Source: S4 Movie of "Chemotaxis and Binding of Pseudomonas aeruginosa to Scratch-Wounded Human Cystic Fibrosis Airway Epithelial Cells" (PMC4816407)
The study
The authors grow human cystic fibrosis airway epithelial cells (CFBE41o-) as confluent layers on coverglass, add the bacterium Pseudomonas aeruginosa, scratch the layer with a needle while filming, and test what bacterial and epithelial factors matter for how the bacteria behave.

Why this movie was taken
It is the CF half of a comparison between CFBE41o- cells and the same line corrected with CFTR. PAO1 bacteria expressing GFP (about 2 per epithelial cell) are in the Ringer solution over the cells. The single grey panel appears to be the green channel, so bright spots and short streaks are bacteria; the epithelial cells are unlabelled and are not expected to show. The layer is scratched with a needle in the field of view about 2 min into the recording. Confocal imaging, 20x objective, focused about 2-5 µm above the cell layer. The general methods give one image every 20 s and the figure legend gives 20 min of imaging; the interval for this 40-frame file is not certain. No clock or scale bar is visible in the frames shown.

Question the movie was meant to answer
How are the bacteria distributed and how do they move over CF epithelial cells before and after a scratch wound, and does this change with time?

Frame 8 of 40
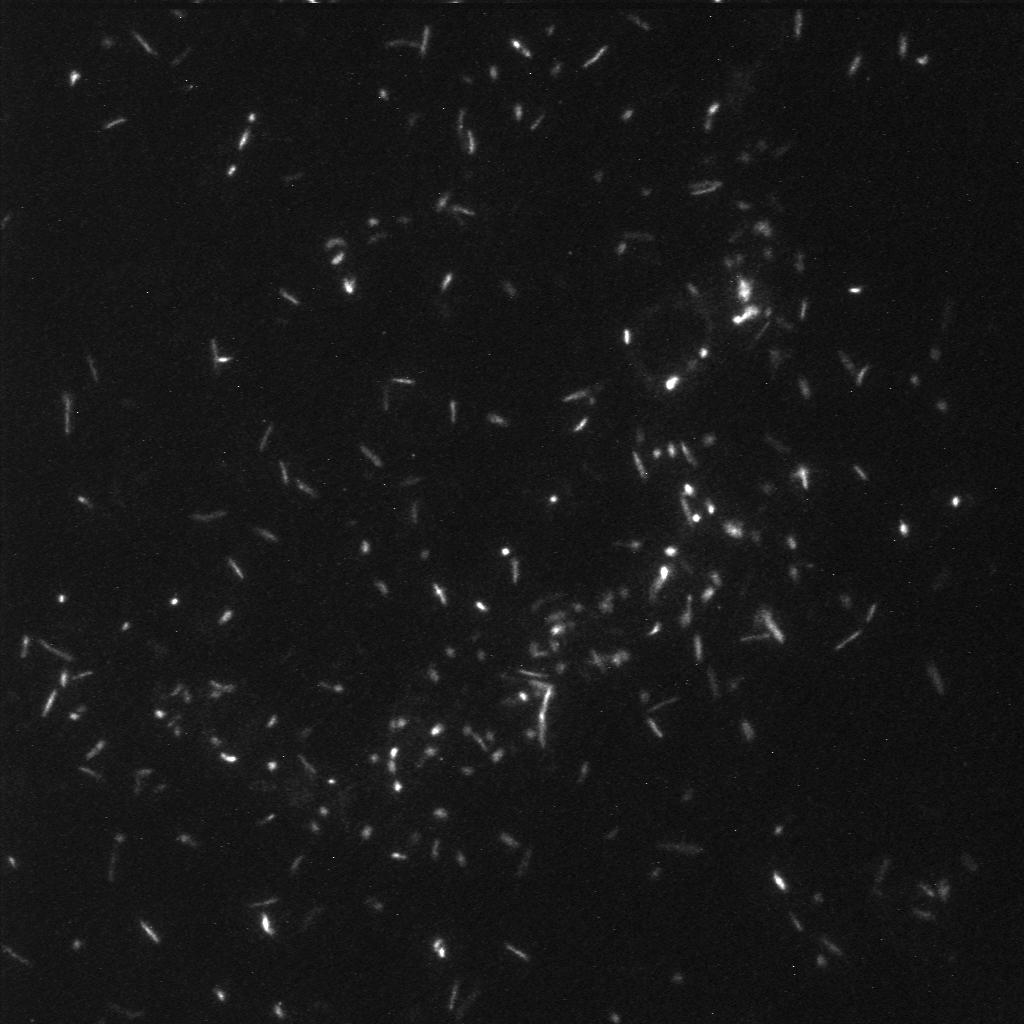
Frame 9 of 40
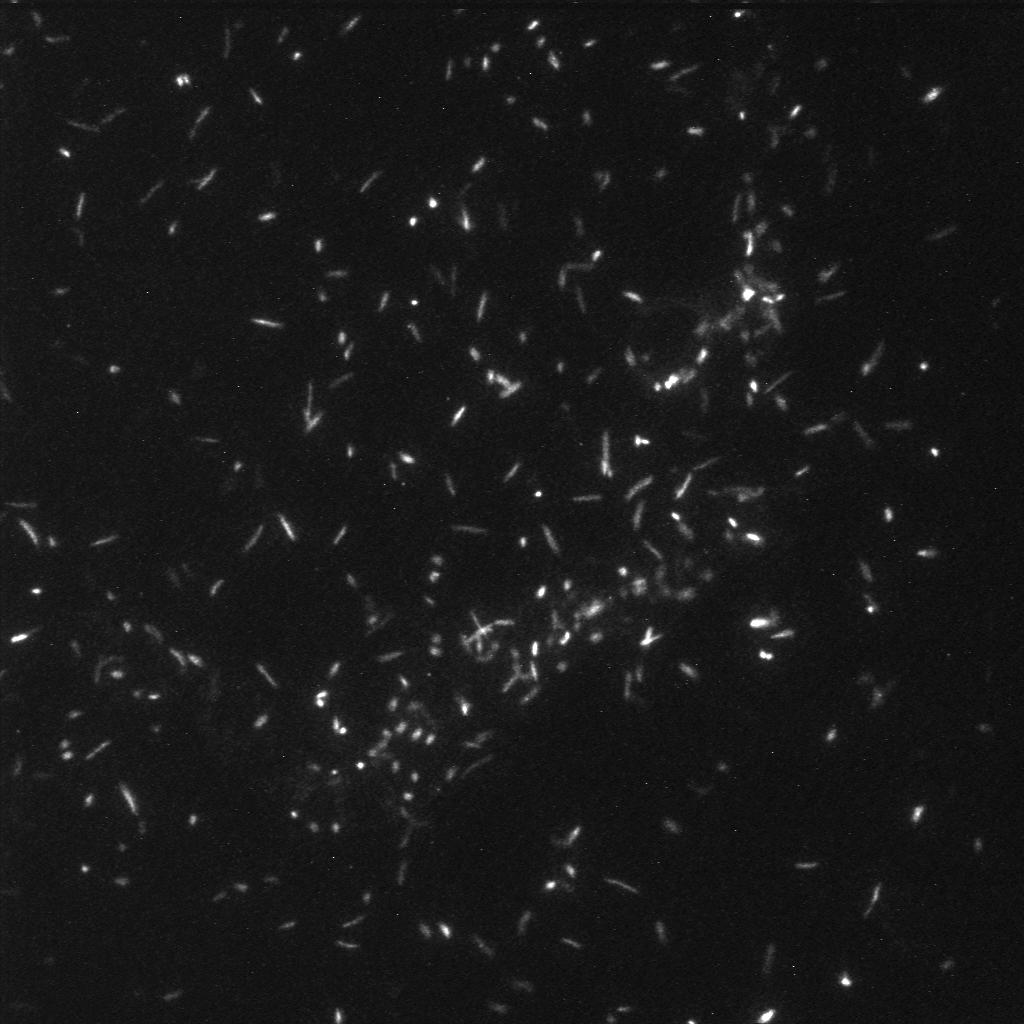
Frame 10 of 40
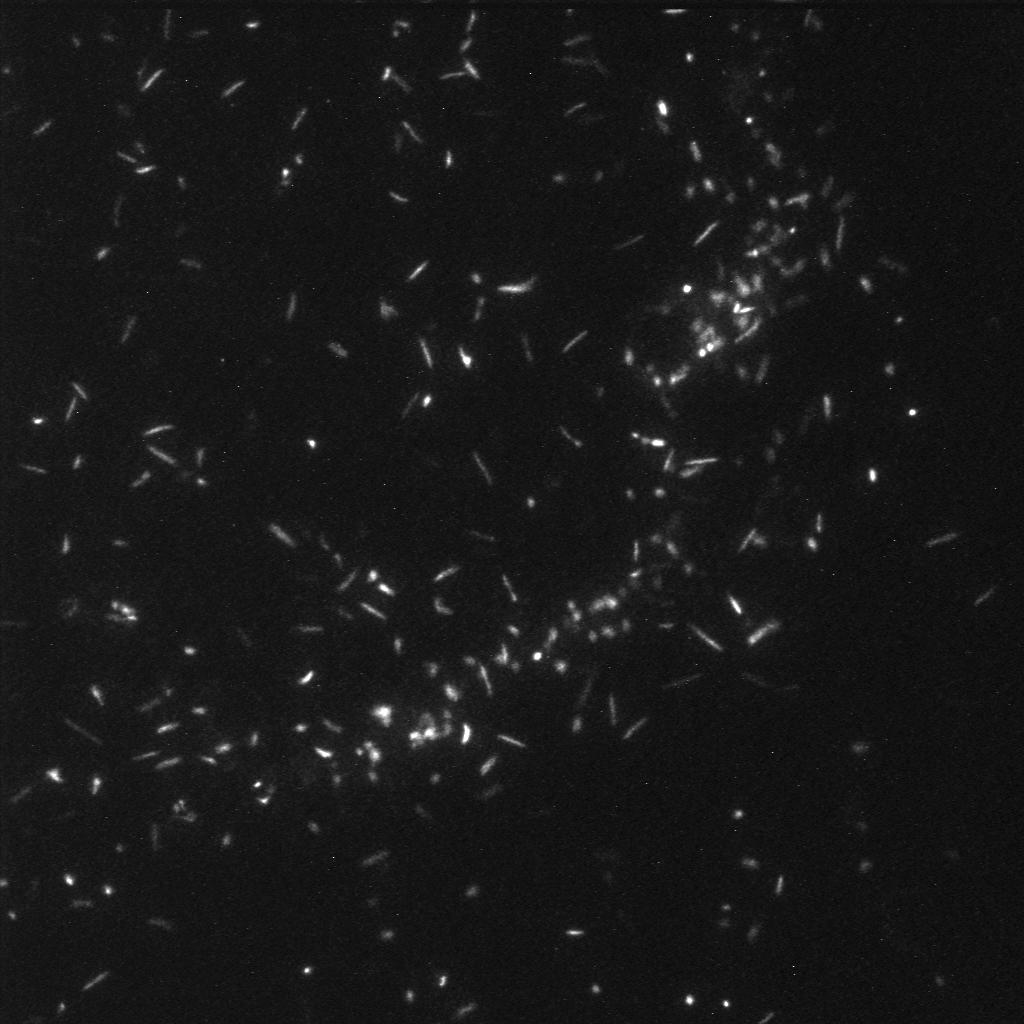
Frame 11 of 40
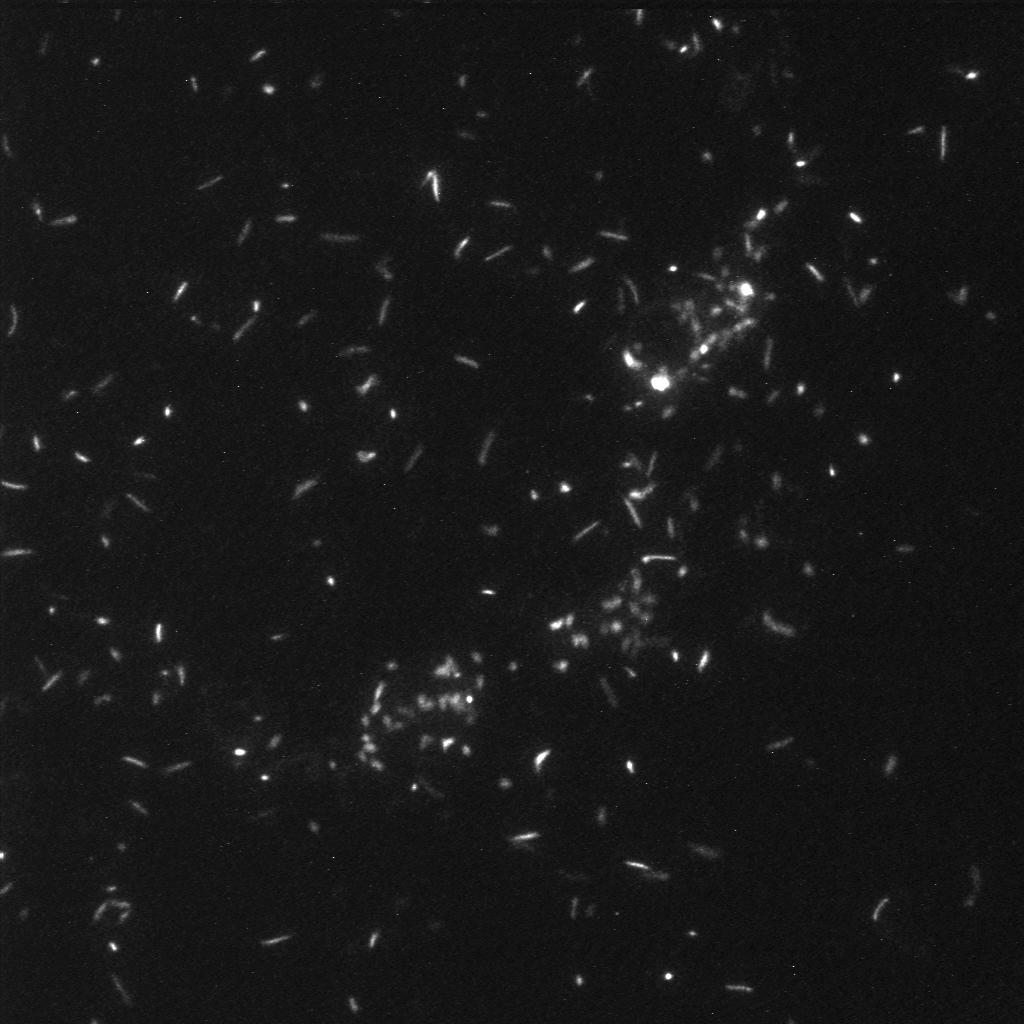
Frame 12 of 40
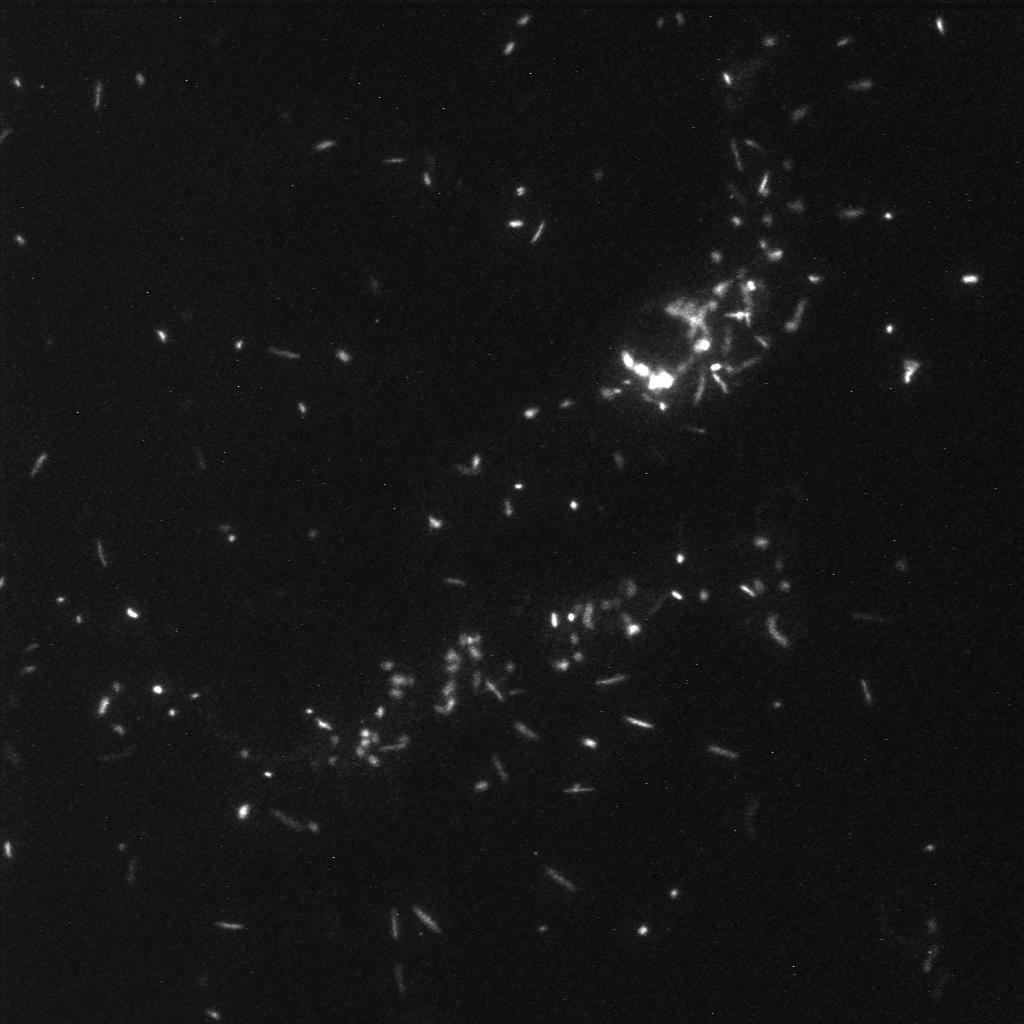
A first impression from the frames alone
Heavy bacterial traffic does not predict where bacteria finally aggregate. Frames: the lower arm is among the most crowded regions at frames 8-11, yet it thins to a line of single, mostly fixed cells by frames 28-33. The ring builds and keeps a dense mass. Inference: attraction and retention are separate steps. Chemotaxis may bring bacteria to the whole damage line while capture depends on rare adhesive sites, or early clusters may amplify themselves by bacterial contact. The branch point, when both sites are crowded but only one condenses, falls at about frames 10-13.

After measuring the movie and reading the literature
Early crowding only weakly predicts where bacteria stay
After a scratch, swimming Pseudomonas crowd several parts of the wound, but one damaged-looking spot builds a dense clump while another equally crowded stretch thins to scattered fixed bacteria; across five movies early crowding gave only a weak guide to where bacteria stayed.

The strong claim fails first: early crowding does carry information about where Pseudomonas finally stay. With eight wound sites per movie chosen by rule, early and late signal are weakly but positively linked over five movies (mean rank correlation 0.31, p = 0.03). What survives is narrower.

In this movie bacteria crowd along the scratch, and two regions then diverge. The ring-shaped site and the lower arm carried similar signal per area through frame 10 (11.4 and 12.4 at frames 9-10). By frames 14-16 the ring held five times more and by the end nearly ten times more. The arm thinned to mostly fixed single bacteria. Bleaching does not explain it. Two facts limit the contrast. The busiest early spot in the field was the ring's own upper side (15.5, against 12.0 for the arm's best disc). The ring also halves after frame 20, its bacteria contracting onto the lower rim.

Around the two sites swimmers were about equally dense at frames 9-12, while the rim clump grew fourfold. Later swimmers favoured the ring by 1.6-fold, with small counts. A faint outline was there before the bacteria. Better holding at the ring is the leading explanation, with stronger or longer attraction as a real rival; a single focal plane leaves depth open. Which host or bacterial feature does the holding is untested.

In the other four measurable movies the busiest early site was never the best holder (ranks 2, 3, 3 and 4 of 8), but S4 is an exception, and with eight sites four of five is about what chance gives. More telling is the spread in the fraction kept, from nearly none to 0.82 in S5 and 0.20 to 1.47 in S1. In S1 the best holder was a nearly stain-free edge rather than dead cells. S9 could not be measured, and the chemotaxis controls were not opened.

The paper already concludes that chemotaxis brings bacteria near and pili bind them. Fig 3A prints this clump, with the measuring circle beside it; Figs 1, 2, 6, 7 and 8 were viewed, 4 and 5 were not. The nearest outside work shows aggregates forming almost only on extruded dead cells. The remaining novelty is a modest site-by-site measurement. Depth stacks, faster imaging and a dead-cell stain over many wounds would decide the cause.

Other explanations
1. Stronger or longer attraction at the ring (about 25% as main cause; probably contributes). For: the ring's upper side was the busiest disc early; swimmers around the ring were 1.62 times those around the arm at frames 13-16 and 1.26 at 17-22; pooled rho 0.31. Against: ratio 0.71-1.08 to frame 12; the later excess in signal is 5- to 10-fold. Swimmer counts are small (31 vs 25 objects) and the ratio swings later (0.65, 2.89). 2. Focal plane: arm bacteria settled out of the single slice (about 12%). For: one plane, ring may stand higher. Against: sharp fixed arm cells stay in the plane to frame 40. Not excluded. 3. Bacterial contact feedback (about 8% alone). For: growth along the rim from few fixed cells. Against: the densest masses in S12 and S14 dissolved, other strains. 4. Dead (PI-positive) cells are the holding sites. Against: in S1 (one movie) the best-holding cluster is on a nearly stain-free edge (red 0.02-0.55%), while a PI-positive site fell from 17.4% to 2.2% green area. Counting yellow overlap softens this: one PI-side disc keeps 5.7 rather than 2.9, yet the edge still holds most (14.9). 5. Bleaching or display artefact: not supported.

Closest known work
Nearest: PMC5158079 (opened, passages): P. aeruginosa aggregates form from recruited free swimmers almost only on extruded dead cells, the rest of the surface resisting attachment; it cites the source paper. Same: a few local host sites hold the aggregates. Differs: MDCK layers, no measure of early traffic against later holding. PMC4816407 (source, opened): chemotaxis then pilus binding, from mutants and one wound region per movie. PMC4223071 (opened, passages): aggregates start from a 'sentinel' bacterium and grow in minutes, aided by the type III translocon; no wound. PMC9535007 (opened, passages): H. pylori attachment follows chemotaxis to host urea, a contrasting case. PMC11168685: seen in search only. Left as new: the site-by-site measurement within a scratch wound, with a weak positive link between early crowding and final holding.

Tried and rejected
The claim that traffic does not predict final location: rejected as stated (pooled rho 0.31, p = 0.03; whole field 0.28-0.30). Hand-drawn sites replaced by rule-chosen discs, which turned S4 from support into the exception for 'busiest is not best holder'. Raw frame overlap as immobility: inflated by crowding, chance 0.72-0.85 in the ring. Tracks of fixed cells: merged peaks and gaps, not usable. S14 box measure: the clump drifts out of the box, so its fall to 2.8 overstates the loss; by disc its place holds 8.2 late. PI-positive capture as full explanation: not supported in S1. S9: not measurable.

